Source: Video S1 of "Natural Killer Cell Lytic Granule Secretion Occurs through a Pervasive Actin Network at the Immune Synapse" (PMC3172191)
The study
The authors use high-resolution light and electron microscopy to examine how the actin network at the natural killer (NK) cell immunological synapse, the contact an NK cell makes with its target, relates to secretion of lytic granules.

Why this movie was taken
To follow the kinetics of actin at the contact in live cells. The cell is from the human NK line NK-92, stably expressing GFP-actin (green), with no drug treatment. Instead of a target cell it meets a glass-bottomed dish kept at 37°C and coated with antibodies to the activating receptor NKp30 and the integrin subunit CD18. Imaging is by TIRF microscopy, which shows only about the first 100 nm next to the glass, so actin higher in the cell is not seen. Single panel, one colour. Frames are about 30 s apart (2 per min) for about 50 min; the red clock reads h:min:s, with zero set relative to activation. No scale bar is printed.

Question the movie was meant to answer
How do the amount, area and distribution of actin at the contact surface behave over time after the cell meets the activating surface?

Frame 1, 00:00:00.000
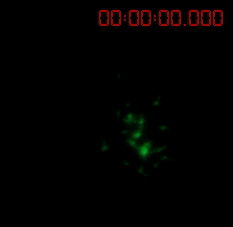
A natural killer cell kills by pressing an immunological synapse against its target and releasing lytic granules, which carry perforin and granzymes, through it. Actin does several jobs there. In other work, integrin engagement (here through CD18, the β2 chain of LFA-1) and activating receptors such as NKp30 signal through Vav, Rac/Cdc42, WASp and WAVE to Arp2/3, which builds the branched filaments that spread the cell and help hold the contact together. Yet a dense cortex could also block granules from reaching the membrane, so how actin is arranged across the contact matters for secretion. Here the antibody-coated glass stands in for the target, and GFP-actin reports actin, both filaments and unpolymerised subunits, in the thin layer beside it.

At time zero the NK-92 cell is only beginning to touch. Its actin reaches the glass as a cluster of separate patches, strongest in one focus, with weaker isolated spots around them and a few short, thin extensions. These are probably the tips of microvilli, ruffles or filopodia making first contact, with the membrane between them still too far from the glass to be seen. There is no continuous footprint and no peripheral actin ring yet, so the synapse has not formed. Dark areas therefore cannot be read as actin-free cortex.

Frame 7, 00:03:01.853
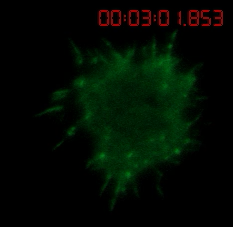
The NK cell has turned its scattered touches into one broad, spread contact and is now shifting actin toward the rim. Spreading is fastest at first: within about 30 s the patches multiply and join into a footprint full of bright foci and spikes, and by 1 min a continuous sheet of membrane lies against the glass. This fits receptor-driven Arp2/3 assembly pushing the edge outward, and supports reading the first patches as protrusion tips. Between 0:30 and 2:31 the footprint more than doubles while its total GFP-actin rises only about a fifth, so the cell first spreads its actin thin.

From 1 to 2 min the central foci fade roughly in place, so they probably disassemble or flatten as the membrane settles rather than travel outward. By 3 min the margin bears long filopodia, some touching the glass ahead of the main footprint, and is brighter than the centre. Bleaching alone would not brighten the rim. An early, uneven peripheral ring is forming, but the centre still carries diffuse GFP-actin, either a fine mesh or free subunits, so it is not shown to be actin-free. By 2:31 one small patch beside the centre is clearly dimmer than the sheet around it, and it keeps its place at 3:01.

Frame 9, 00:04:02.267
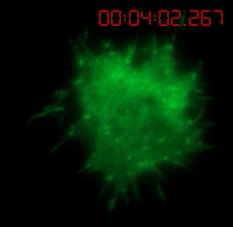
The NK cell is now loading actin onto a contact it has already spread. The footprint grows little in this minute, yet GFP-actin rises strongly across it. The rise begins near one margin by 3:32, then by 4:02 forms a broad arc that continues along the adjoining side, just inside the filopodia. The filopodia themselves brighten much less, which argues against a simple change in illumination. Sustained NKp30 and CD18 signalling is probably driving Arp2/3 assembly of a denser cortical network, although the cell body pressing closer to the glass would also bring more actin into the TIRF layer. Frames 30 s apart cannot show whether the arc flows inward or assembles in place.

The centre gains actin too, with small foci and slightly dimmer patches, so the central dimming at 3 min was not the start of lasting clearance. The synapse is asymmetric, with actin throughout. Filopodia keep probing, and one has lengthened and bent at its tip.

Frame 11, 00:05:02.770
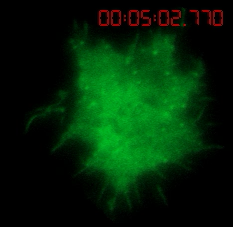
The NK cell is redistributing actin across its contact rather than consolidating a ring. The arc of 4:02 broadens into the centre by 4:32, and by 5:02 the densest GFP-actin lies on the opposite side of the footprint while the arc's original site has dimmed. Gain on one side with loss on the other fits a travelling wave of assembly with disassembly behind it, as Arp2/3-driven waves behave in other leukocytes. The cell body rocking against the glass could look similar. A small dim patch stays roughly in place throughout, which makes wholesale sliding of the network less likely. The arc noted earlier was therefore transient, not the start of a stable peripheral ring.

The centre is now among the actin-rich regions, with only faint, shallow dim patches, so no central clearance is visible at this scale. The edge advances modestly as sheet fills in around the bases of some filopodia, probably by lamellipodial growth, while the long bent filopodium persists and curves further.

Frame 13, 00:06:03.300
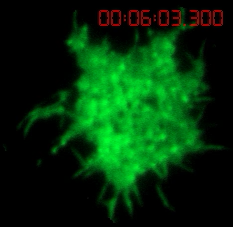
The NK synapse is covered by a mottled actin network, dense foci and strands around small dim gaps, and has neither a peripheral ring nor one large central clearing. Much of this texture was probably present already: between 5:02 and 5:33 the haze drops and sheet and filopodia sharpen together, as a focus or TIRF-angle change would do. The faint patches of 5:02 now stand out in the same places as distinct gaps, and the largest lies where a dim patch has been since about 2:31. With the haze gone, the densest actin at 5:33 still lies on the side opposite the 4:02 arc, and the arc's side is the poorest, which supports a real sweep of assembly across the contact. Haze may still have inflated the total gain at 4 to 5 min.

From 5:33 to 6:03 the poorer side catches up, rising most while the densest side gains little, so actin evens out over the contact. Several central gaps hold position while many foci around them change, suggesting actin turns over within a fairly stable framework. These gaps are thinner or more distant cortex, not proven holes for granules. The sheet rises by about a quarter and filopodia by 10 to 25%, so assembly is plausible but brighter illumination may contribute. The footprint barely grows; filopodia keep probing its edge.

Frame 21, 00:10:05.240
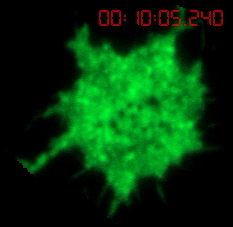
The NK cell now holds a mature, slowly changing synapse: actin covers the whole contact, and the network keeps remodelling around a persistent set of small central gaps. The largest gap and the row of smaller ones beside it stay nearly in place for four minutes, varying in sharpness and looking clearest at 10:05. About half of the bright foci are gone from their sites within 30 s, yet others stay or re-form at the same sites for minutes. This strengthens the idea of filament turnover within a steadier framework, probably Arp2/3 nucleation balanced by cofilin-type disassembly. In other NK-92 cells on these antibodies, synaptic actin foci last about 42 s on average and depend on Arp2/3 (PMC5835143). The gaps neither merge into one clearing nor leave a peripheral ring, and whether granules use them cannot be seen here.

At the edge, exploration gives way to local consolidation. Sheet fills in between basal filopodia, turning them into a tapered lobe, and several other filopodia shorten or fade, either retracting or lifting off. One branched protrusion dwindles after 8:34, while its neighbour grows from separate beads into a thick, continuous arm, whose tip is cut off by the image crop.

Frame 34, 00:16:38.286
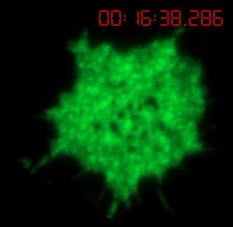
The NK cell has stopped expanding much and is maintaining its synapse, evening out the outline while actin turns over inside. Sheet advances gradually into the bays between protrusions, on both flanks and along the notched upper margin, as the protrusions themselves shrink. The thick arm that grew before 10:05 thins by about 12:06 and stays slender, its base merging into the sheet, so it was transient. Probably Arp2/3-driven lamellipodial growth fills the bays while protrusions retract or lift off. One filopodium on the lower margin still lengthens, so probing continues.

The largest central gap, in place for about 14 minutes, and the row beside it, for about ten, persist while many neighbouring foci keep changing. This supports fast turnover within a steadier framework. Smaller gaps look more numerous at 16:38, but clarity varies between frames (haziest at 15:07), so a lasting increase is unproven. Overall GFP-actin stays within a few percent of its 10-min level, apart from a one-frame dip at 11:36. Actin still spans the centre, with no stable ring or broad clearance; any granule would have to pass through or between parts of this network.

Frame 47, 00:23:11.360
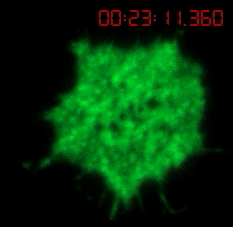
The NK cell is holding its synapse in a near steady state: the footprint grows only about 3% in six and a half minutes, while the network inside keeps being rebuilt. GFP-actin drifts down by 5 to 10%, mostly after about 18 min. So slow a fall could be bleaching or a slight net loss, but assembly and disassembly are probably close to balanced, with receptor signalling still sustaining Arp2/3 activity.

The largest central gap and its neighbouring row stay in place, the row now for about 17 minutes and the largest gap for about 20, blurring at 21:10 and sharpening again by 22:10, probably through focus. Bright foci around them rearrange between frames, and by 23:11 some actin lies in oblique strands beside the gaps, which could be bundles or aligned foci. The extra small gaps below the row at 16:38 fade within minutes, so that increase was transient. There is still no ring or broad clearance.

At the edge, sheet fills slightly more of the lower flank bay. The lower filopodium lengthens and hooks sideways, and another extends from the adjacent flank, so probing continues without net spreading.

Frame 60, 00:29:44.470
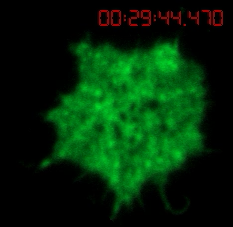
The NK cell keeps its synapse the same size while the actin inside looks more uneven, with foci and dim gaps standing out more sharply by 29:44. The contact looks nearly uniform at 25:12 and again at 28:13, then grainy at 28:43 as filopodia sharpen and the halo around the cell shrinks, so focus explains much of this. GFP-actin ends about 15% lower. Roughly half of that is a steady drift, from net disassembly or bleaching, and the rest goes in the single step at 28:43, when haze is lost. A one-frame dip of about a fifth at 23:41 hits contact and filopodia alike and recovers, so it is not turnover.

The largest gap and its row still persist, now for about 27 and 23 minutes. At 28:43 the largest gap spreads toward the row, but actin separates them again a minute later, so local clearing is reversible. The oblique strands of 23:11 are gone, and a dense actin patch appears in one upper lobe by 29:44, which fits continuing turnover.

The hooked filopodium curls steadily back toward the cell into a near semicircle, probably by tip growth or bending of its actin bundle. The flank filopodium and the distal end of another protrusion fade, retracting or lifting off.

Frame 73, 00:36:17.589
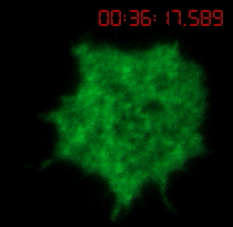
The NK cell keeps its synapse the same size while the GFP-actin signal beside the glass drops. The signal is level until 32:15, falls by about a fifth within one 30 s step at 32:45, regains a little and then stays about 17% below its 29:44 level. The step hits margin, centre and filopodia together, so an illumination or focus change is more likely than waning receptor signalling or disassembly, which need not switch everywhere at once. Foci also blur by 33:46. Actin does redistribute on top of this: the dense upper-lobe patch disperses, while the flank opposite the largest gap keeps relatively bright actin.

The largest gap, now about 34 minutes old, widens at 30:44 to 31:45, is back near its 29:44 size by 32:15 and fluctuates after that, whereas the row beside it softens into a diffuse dim area by 36:17. Actin still separates and surrounds them, with no ring or broad clearance.

The hooked filopodium keeps its curl until 33:16, then loses it from the tip within about two minutes, leaving a shorter, nearly straight shaft. Its distal end has retracted or lifted off.

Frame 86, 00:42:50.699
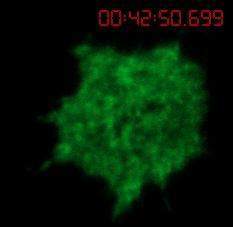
The NK cell keeps its synapse spread at the same size while its GFP-actin signal settles about 15% lower than at 36:17. Part of the loss is again abrupt: the signal falls by about a fifth at 39:18 over contact and filopodia together, recovers most of it by 39:49 and is then nearly level. Bleaching and imaging changes could explain this, so it does not show that the cell holds its footprint on less actin.

Turnover continues inside. A dense patch forms again in the upper lobe that carried one near 30 min, peaks at about 41:20 and is gone a minute later. The bright flank opposite the largest gap is still dense at 41:50 but has broken into scattered foci by 42:50, while a compact patch appears near the lower corner of that flank. The largest gap persists, now for about 40 minutes. The row beside it is distinct again by 38:18 and sharp at 42:50, with actin strands between its gaps, so its softening at 36:17 was temporary and probably partly focus. Actin still spans the centre, without a ring or broad clearance.

The lower-margin filopodium thins, and by 42:20 its proximal shaft is fainter than its distal part, which suggests local lift-off or thinning of the bundle rather than simple retraction from the tip.

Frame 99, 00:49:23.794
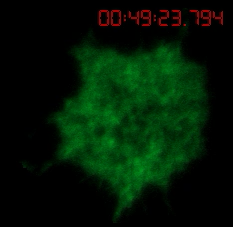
The NK cell is sustaining its synapse late in the response: the footprint keeps its size and actin still turns over. GFP-actin drops about 15% in one 30 s step at 44:21, across margin and centre together, and then stays nearly level, which points to imaging more than to net disassembly. Beside the central row, a dense patch builds from 43:21, peaks at about 44:21 against the rest of the sheet and has broken up by 45:22. The compact corner patch lasts until about 47:22 and then disperses. A patch in the upper part of the contact is strongest at 45:52 and weak after 48:23, so assembly sites differ in lifetime.

The largest gap is recognisable through 49:23, about 47 minutes in all, though smaller and shallower at the end as the whole network blurs, so closure is not shown. A round gap beside the row is distinct at the end. After early spreading and a transient rim, this contact has kept a porous network across its centre rather than a ring with one clearing.

The filopodium at the corner regains a bent distal segment by 46:22. The lower-margin shaft is continuous again at 43:51, but its proximal part is faint once more by 44:21, so it flickers in and out of the TIRF layer, which favours lift-off over lasting bundle loss.

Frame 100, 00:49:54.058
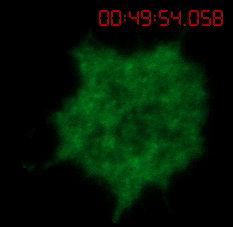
The NK cell ends the movie still holding its synapse open, with its edge and remaining filopodia barely changed. In these 30 s the dense foci beside the central gaps soften, and the round gap that was distinct at 49:23 loses its crisp edge. Contrast falls slightly on both sides of the contact, so a small focus change probably contributes. The rearrangement between the two frames is no greater than in most steps of the movie, so filament assembly and disassembly are probably continuing at their usual pace, and no new event is shown.

The largest gap can still be made out in its old place, though shallow. The central dim patches partly encircle an area that still carries GFP-actin, so they have not merged into one clearing. Actin remains across the centre about 50 min after activation. Thinner spots in this network could let granules reach the membrane, and in other NK cells granules are released through low-density regions of a pervasive actin network (PMC5835143), but no granules are labelled here.

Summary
An NK cell builds its synapse by turning activating-receptor and integrin signals into actin assembly, probably through Arp2/3, which spreads the contact and then maintains it. At time zero this NK-92 cell touches the glass only through scattered patches. A continuous footprint forms by 1 min, and by 3 min it has filopodia and a brighter, uneven rim. That rim does not last: from 3:32 GFP-actin rises first along one margin and then sweeps across the centre to the opposite side by 5:33, though haze may inflate the gain. By about 6 min the contact is a mottled network of foci around small gaps. Until about 17 min, sheet fills the bays between protrusions, then the outline stays nearly constant. Inside it, about half of the foci change within 30 to 60 s, while the largest gap, first seen as a dim patch at 2:31, stays recognisable to the end. GFP-actin peaks near 10 min and falls slowly from about 18 min, partly in abrupt steps, yet the cell stays spread at 49:54 with actin still across its centre.

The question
The movie answers this partly. Area is clearest: it expands steeply in the first minutes (00:00 to 05:02), grows modestly until about 16:38, then holds to 49:54. Distribution is also fairly clear: early patches and a transient rim give way to a contact-wide network with small gaps and changing foci (16:38, 36:17, 49:54). No lasting ring or single central clearing forms. This agrees with other NK-92 cells on these antibodies, whose synapse centre is never empty of F-actin and fills with a dense mesh within 5 min (PMC5835143). Amount is less certain: GFP-actin rises early and plateaus from about 7 to 18 min, is about 20% below its peak by 30 min and less than half of it at the end. Much of that fall may be imaging: steps of 15 to 20% at 32:45, 39:18 (mostly reversed) and 44:21 affect the whole contact within one frame. Another GFP-actin NK-92 cell in the study, filmed half as often, lost about 40% over a similar time, which fits bleaching. This is one cell, and it cannot show whether the gaps are true openings or serve secretion.

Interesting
1. The largest gap keeps its place for about 47 minutes, far longer than most neighbouring foci. It is present before the dense network fills in, so it may mark a place where assembly is excluded rather than a hole cut later. A stable scaffold, adhesion pattern or organelle may maintain it, or the membrane may arch away from the glass there. I am fairly sure it persists but unsure why. Imaging actin with a membrane dye and labelled granules in TIRF, plus FRAP, would separate these.

2. Between 3:32 and 5:33 dense actin moves across the contact from one margin to the opposite side, then evens out by about 6:30. A wave of Arp2/3 assembly may load the cortex after spreading is mostly complete, or the cell body may settle onto the glass from one side. Confidence is moderate, because the sweep begins in hazy frames but the dense side remains once they sharpen. Faster imaging with a membrane marker, and Arp2/3 inhibition at 3 min, would test this.

3. Sheet fills bays between protrusions, while the lower-margin filopodium's proximal shaft fades and briefly returns. Filopodia may anchor the advancing sheet while detaching reversibly from the glass. I am fairly sure of the filling and less sure of lift-off. Interference reflection with confocal imaging would show lift-off; formin inhibition would test anchoring.

